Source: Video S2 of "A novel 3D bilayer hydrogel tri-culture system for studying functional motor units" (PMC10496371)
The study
The authors build a 3D culture of three mouse cell lines, meant to model the motor unit (one motor neuron and the muscle fibres it innervates). C2C12 myoblasts differentiate into myotubes on a micro-molded gelatin hydrogel; IMS32 Schwann cells are embedded in a Matrigel layer above; MN1 motor neurons are plated on top. MN1 cells carry a plasmid with mApple (red) and doxycycline-inducible NGN2, ISL1 and LHX3.

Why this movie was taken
It is part of the functional tests of the culture. Motor neurons were seeded at ultra-low density (200 cells per cm2) on day 7 so that a single one could be viewed with the myotubes around it. It is a live recording, single panel, under bright field illumination through a Texas Red filter, so unlabelled myotubes and the mApple-marked neuron all appear red; red alone does not identify the neuron. No added stimulus is mentioned. No arrows, clock or scale bar are visible in the frames supplied; culture day and frame interval are not stated for this recording.

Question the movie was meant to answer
Do the myotubes move, and if so where in the field, how much and how often, relative to the motor neuron?

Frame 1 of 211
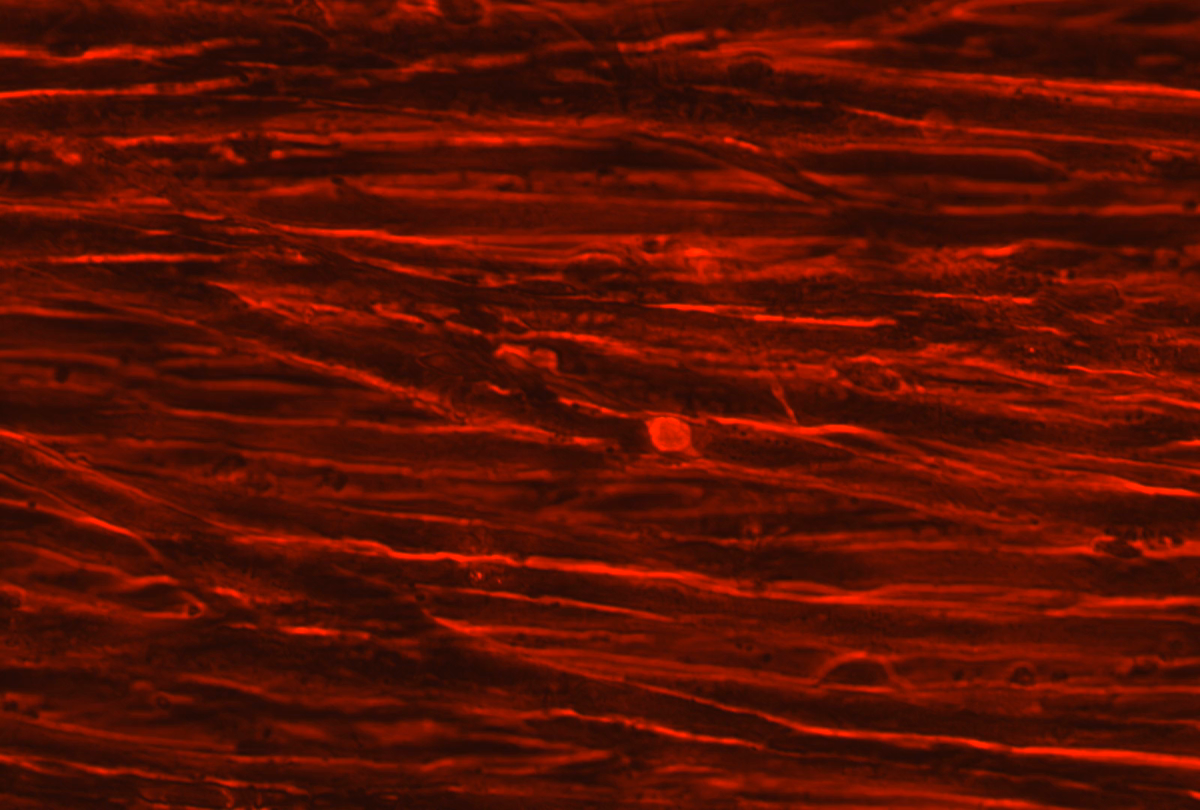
This culture rebuilds a motor unit in miniature. C2C12 myoblasts have fused into long, multinucleate myotubes, which pack the field side by side along one shared axis, as expected if the molded gelatin guided their alignment; a few cross it obliquely. Parallel fibres would shorten along the same line, and adhesion to the gel and to one another could pass one fibre's pull to its neighbours.

The compact, rounded cell lying on the myotubes near the centre, with short tapering corners, is probably the MN1 motor neuron. Its shape and position suggest this, since unlabelled muscle shows through the same filter. I cannot trace an axon from it to any fibre, nor pick out the Schwann cells with confidence.

In a working motor unit, the neuron's action potential releases acetylcholine, receptors depolarize the muscle membrane, and calcium leaving the sarcoplasmic reticulum lets myosin pull on actin. C2C12 myotubes can also twitch spontaneously in other cultures, so movement alone would not prove innervation. The test is where, how far and how often fibres move relative to the neuron. For now the myotubes look continuous and extended, structurally ready to pull, but a single frame cannot show whether any is contracting.

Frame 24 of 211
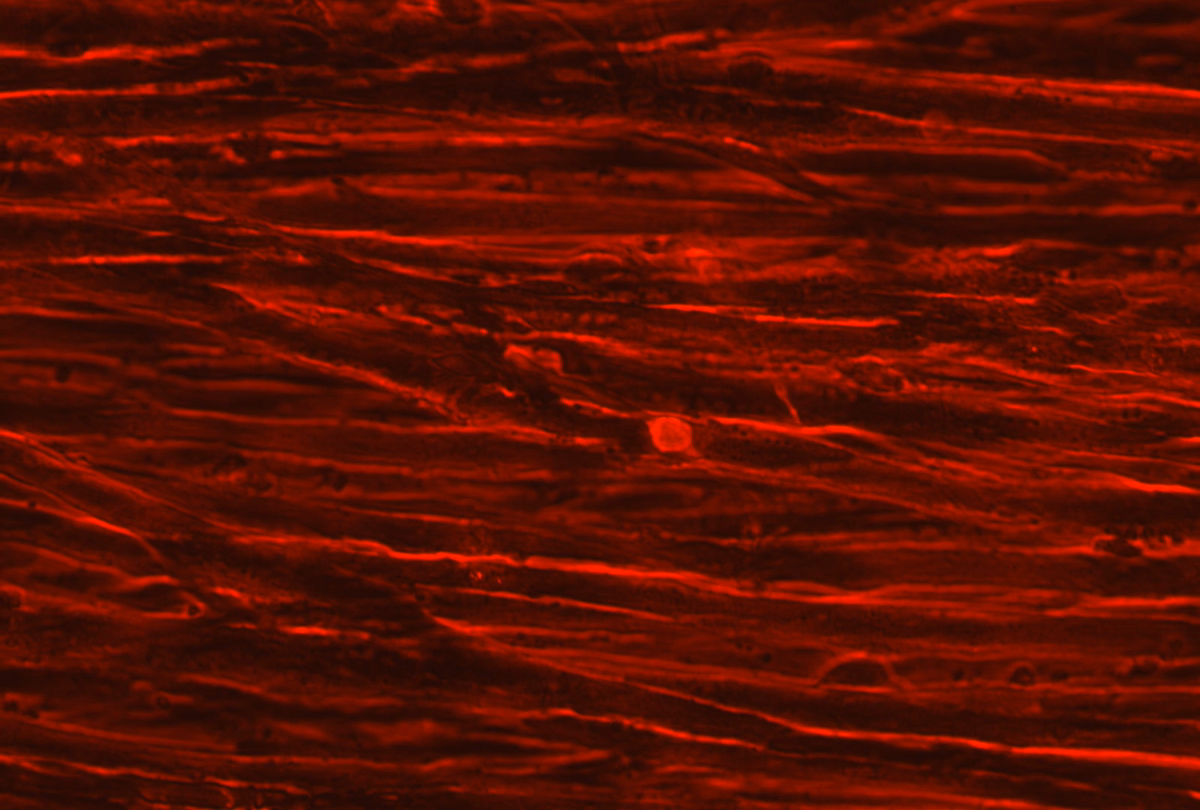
The muscle is twitching beside the presumed neuron. The band of myotubes just above the soma is relaxing as the recording opens, then contracts at frame 9 and again at frame 22. Each time the small irregular cell lying on it jumps rightward within two frames, by about a fifth of the soma's width, holds briefly and has recoiled about seven frames after onset. The thin spur on the other side of the soma shifts the same way, but fibres farther right, slightly lower, are drawn leftward and up. The band's two ends therefore close toward the stretch beside the soma, which itself barely moves, so shortening probably centres near the neuron and the outer parts are stretched or towed.

Fast pull and slower return fit myosin shortening sarcomeres during a calcium rise, then relaxation as calcium is pumped back into the sarcoplasmic reticulum. Well below the soma, a thin fibre makes its own small pull near frame 11, under a tenth of the soma's width, while muscle along the upper edge stays still. That rules out stage drift and points to more than one active site. Proximity to the neuron is suggestive, but C2C12 myotubes without neurons also contract spontaneously (PMC6555731).

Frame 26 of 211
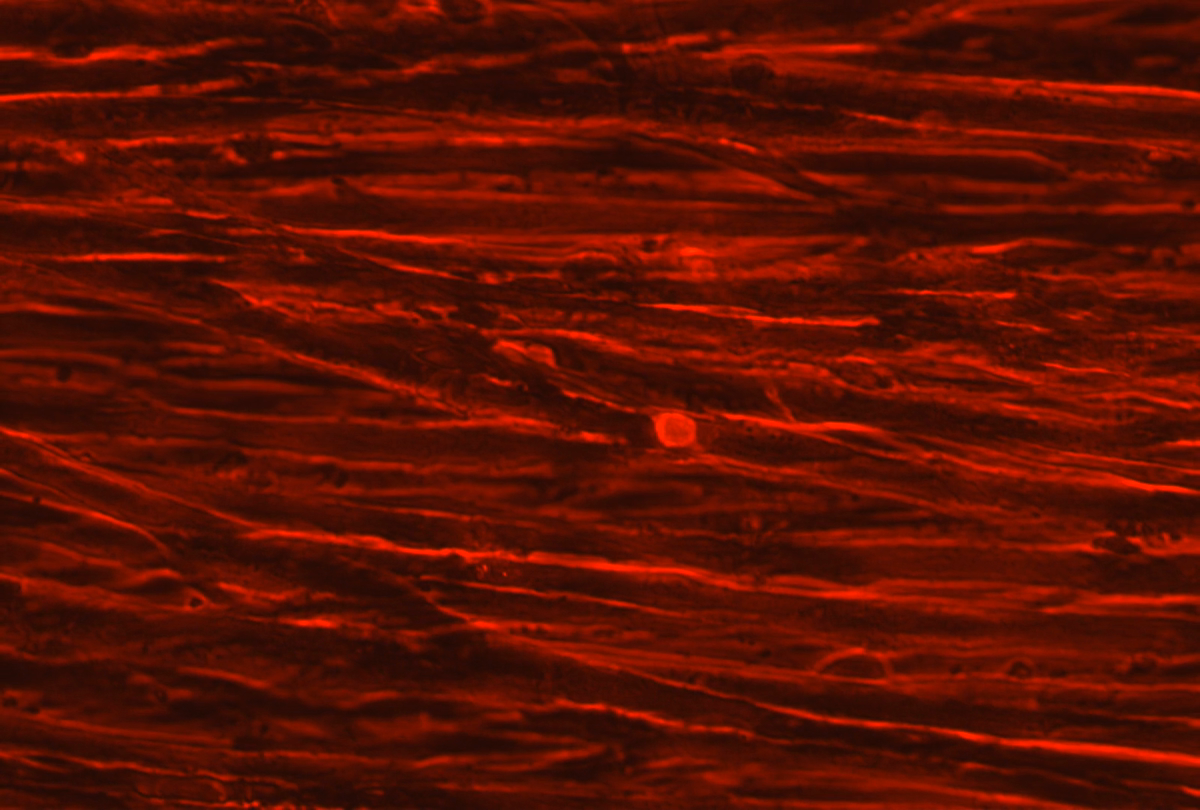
A second, larger group of myotubes contracts while the band above the soma is still relaxing from its pull at frame 22. Below and to the left of the soma, oblique fibres jump rightward and up by almost a third of the soma's width, mostly by frame 25. On the other side, the blunt fibre end above and to the right slides leftward by over a third of the soma's width, and fibres near the right edge go farther still. The spur passes leftward beyond its resting position, so it is being pulled rather than merely recoiling; the irregular cell's leftward move so far could be either. Smearing at frame 25 fits rapid shortening, though a brief focus change could contribute.

The ends converge from both sides, and fibres near the lower edge rise, so active muscle is drawing a large part of the sheet inward. Muscle along the upper edge moves least, and in a different direction, which excludes stage drift. The soma is carried right and up by about an eighth of its width, probably towed by the attached layer. The earlier stillness below it was temporary, and whether the neuron triggers any of this remains open.

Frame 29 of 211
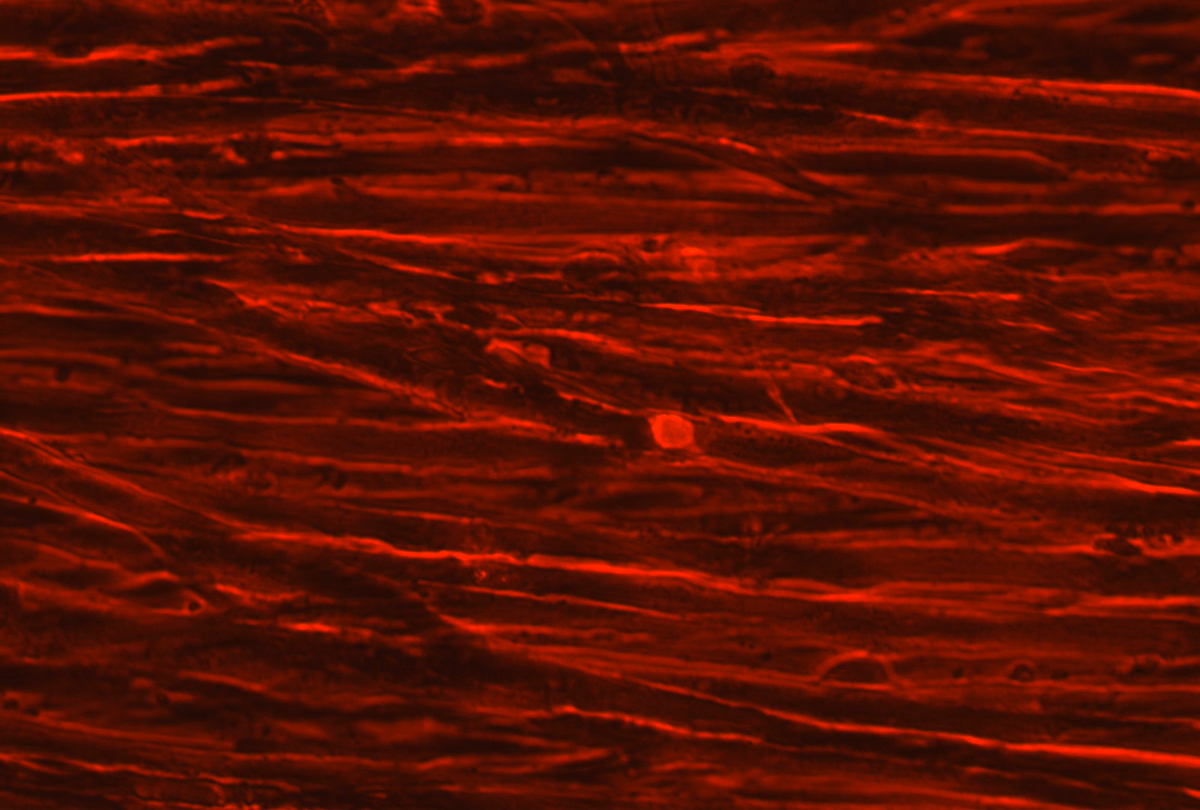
The second group of myotubes is now relaxing, so its pull was a brief twitch rather than a lasting rearrangement. Below and to the left of the soma, the oblique fibres hold their displacement through frame 27, begin to slip back at 28 and have lost two thirds of it by 29. Calcium reuptake probably lets the cross-bridges detach, while the stretched gel and neighbouring fibres supply the restoring force.

The right side lags. The blunt fibre end is still at its full leftward displacement at 28 and has recovered only a quarter of it by 29, so release runs about a frame behind the left. The irregular cell keeps moving leftward to about frame 28, past the position where it rested before frame 22. Recoil from its own band's beat would have stopped there, so the larger twitch has drawn it on.

The soma drifts left and down with the returning fibres, which strengthens the idea that it is passively towed. No visible change in the neuron marks the twitch, so its role remains untested.

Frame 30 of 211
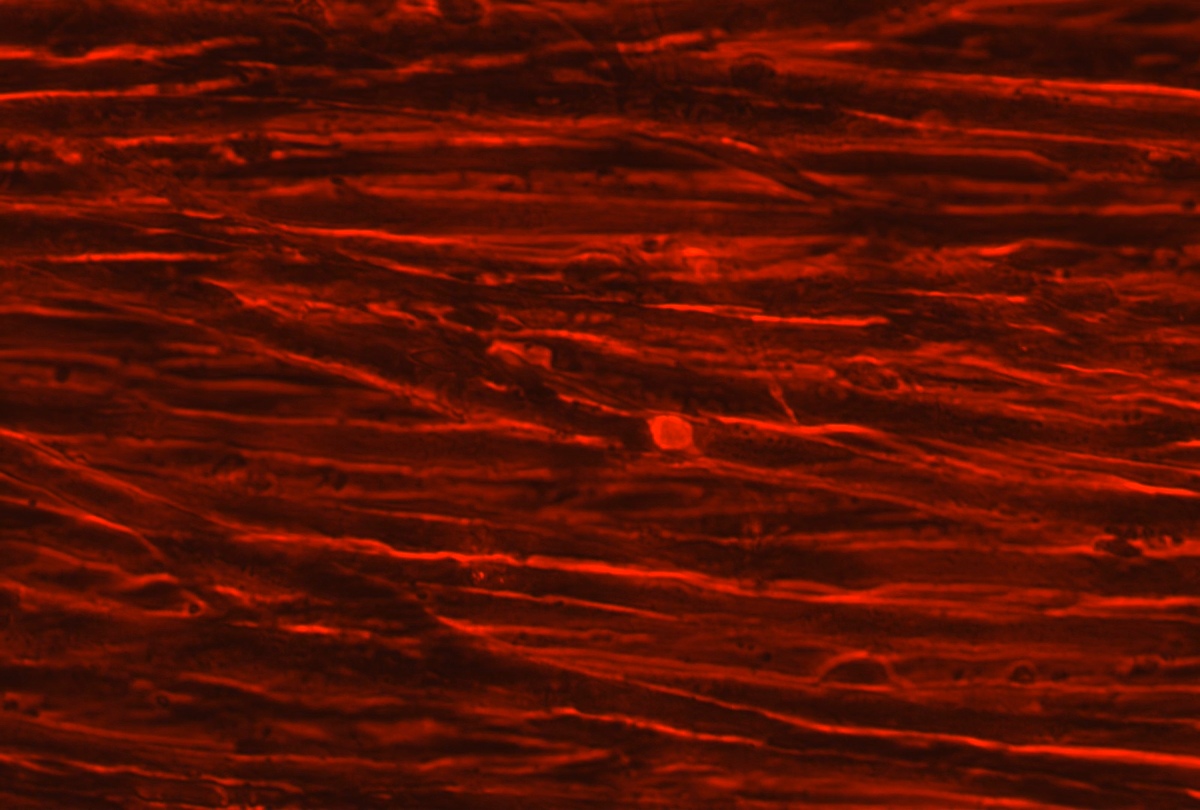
The right side of the muscle is letting go, finishing the larger twitch. Between frames 29 and 30 the blunt fibre end above and to the right of the soma slides rightward along its own axis by about an eighth of the soma's width, and fibres farther right go with it. That end had been drawn leftward and is still short of its resting position, so this is recoil of stretched gel and neighbouring fibres as cross-bridges detach, not a fresh pull.

Below the soma, the oblique fibres are further along and still easing leftward and down, with the soma following slightly. The drawn-in ends are therefore separating on both sides, the right about a frame behind the left. Calcium may fall later on the right, or that side may simply be loaded differently.

The irregular cell starts back rightward from beyond its rest position by a small step, far less than in a beat of its own band. That band contracted last at frame 22 and shows no new contraction here. The soma offers no clue to what triggered the twitch.

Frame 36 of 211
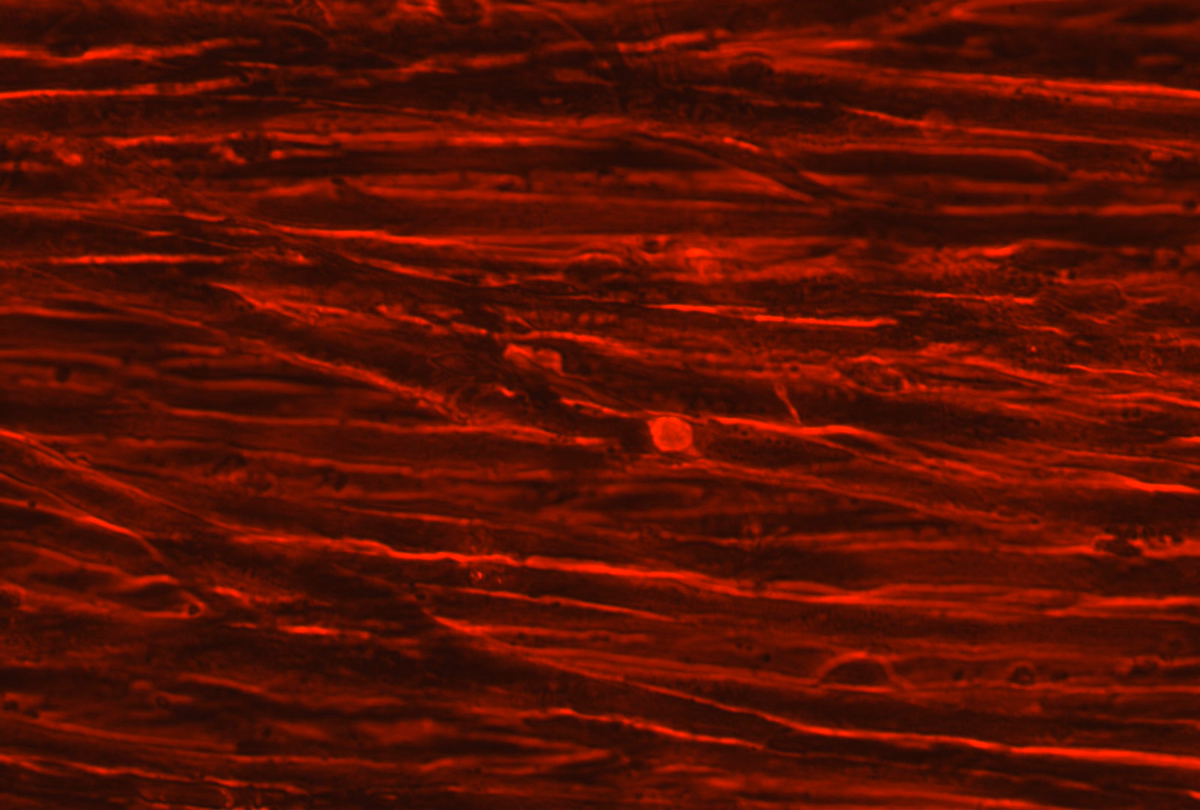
The myotube band above the soma has contracted again. The larger twitch finishes releasing by about frame 32, and the band then rests until frame 35, when the irregular cell jumps rightward, reaching about a fifth of the soma's width from its resting position by frame 36. The oblique fibres to its left move with it, while the spur and the blunt fibre end shift much less. Because travel is large to the left of the soma and small just beyond it, the muscle between, close above the soma, is probably where sarcomeres shorten most.

The quick onset after a pause fits a fresh calcium rise engaging myosin. Pulls begin at frames 9, 22 and 35, so the beat is regular at 13 frames, and the larger twitch in between has neither reset nor delayed it. That favours separate triggers for the two groups even though they tug on one another. The lower oblique fibres stay quiet and the soma barely moves. Such regular twitching could come from a myotube pacing itself or from rhythmic neuronal firing.

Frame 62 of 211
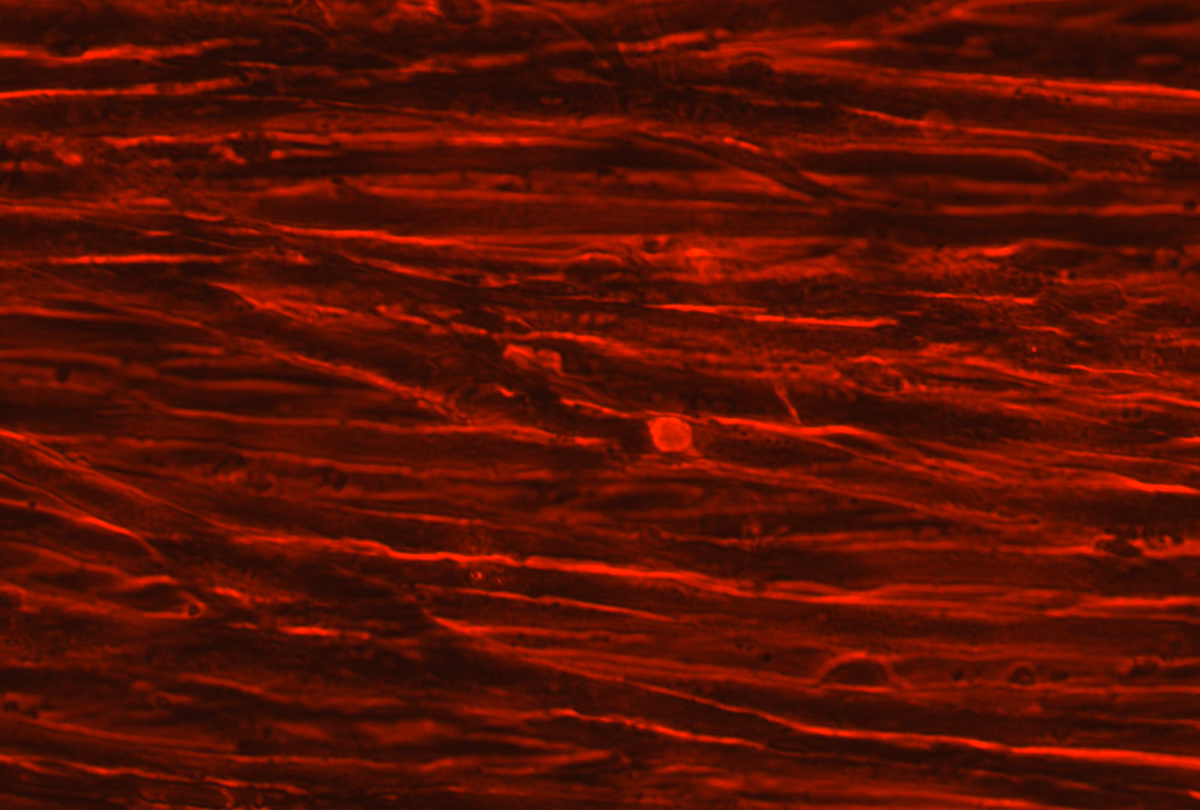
The band of myotubes above the soma keeps a steady beat, and the near match between frames 36 and 62 hides two full cycles. The irregular cell and the fibre fragment just below it recoil by about frame 41, are pulled rightward from 48, return by about 54 and are pulled again from 61. Each excursion is about a fifth of the soma's width, with no weakening, and each interval is 13 frames, as before. Full recoil between beats suggests calcium is cleared before each new release.

A third site is active too. Below the soma, toward the lower edge, a thin fibre is tugged rightward near frames 43 and 58, by less than a tenth of the soma's width, and relaxes over several frames. Its timing differs from the band's and muscle between the two does not visibly move with it, so it probably has its own trigger. The oblique fibres above it shift only slightly, without the large twitch seen near frame 25.

A pacing myotube or a rhythmically firing neuron could set either beat; regularity alone favours neither. The soma stays almost still.

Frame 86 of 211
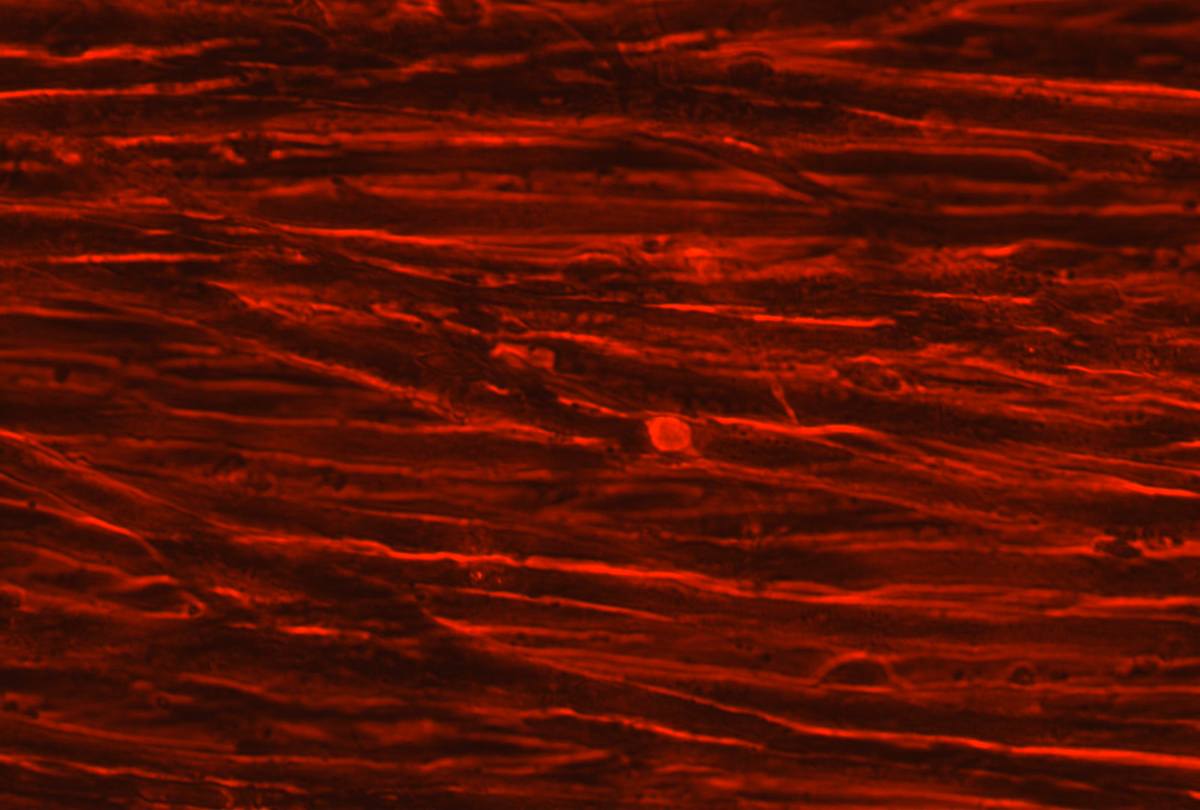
The band of myotubes above the soma completes another twitch and ends this interval relaxed. From its pulled position at frame 62, the irregular cell recoils by about frame 68, rests, and is pulled rightward again from frame 75, returning by about 82. Travel is still about a fifth of the soma's width, so neither calcium release nor the contractile machinery shows obvious fatigue. This interval is 14 frames rather than 13, too small a change to call slowing.

Between the pulled and relaxed states, the irregular cell moves most, the spur less, and the blunt fibre end to the right hardly at all. The main shortening therefore probably lies between the irregular cell and the soma, close to the neuron, although these structures may sit on different fibres.

The thin fibre near the lower edge makes its small pull at frame 74, almost together with the band. Its previous pulls at 43 and 58 fell well away from band beats, so the two rhythms are drifting past each other rather than being driven as one. The soma shifts only slightly, as if towed. The regular beat still does not distinguish muscle pacing from neuronal drive.

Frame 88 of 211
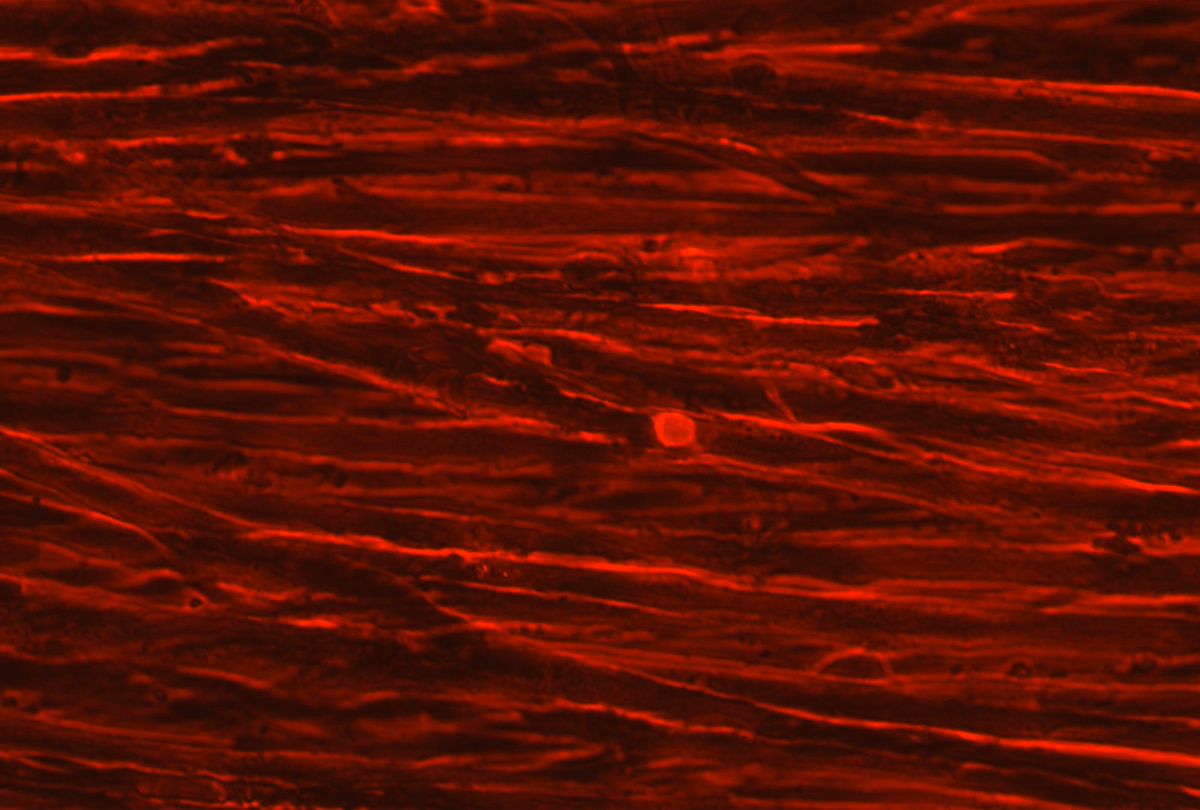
The larger, less frequent twitch returns, just as the regularly beating band above the soma is about due. The oblique fibres below and to the left of the soma jump rightward and up, mostly by frame 87, and the soma is carried the same way. The blunt fibre end above and to the right slides leftward by about a third of the soma's width, fibres near the right edge by about half, and the spur and irregular cell shift left by less. Muscle along the upper edge moves by less than a tenth of the soma's width, so this is local contraction drawing fibres inward from both sides, probably after rapid calcium release.

The pattern repeats that of frames 25 and 26 closely, with the same fibres, directions and sizes, so the same muscle is probably firing again. The band was fully relaxed beforehand, so the leftward shift cannot be its recoil.

This twitch starts 62 frames after the last, against 13 or 14 frames between band beats, which suggests a separate, slower trigger. The soma lies within the moving zone, but being towed is not evidence that it fired.

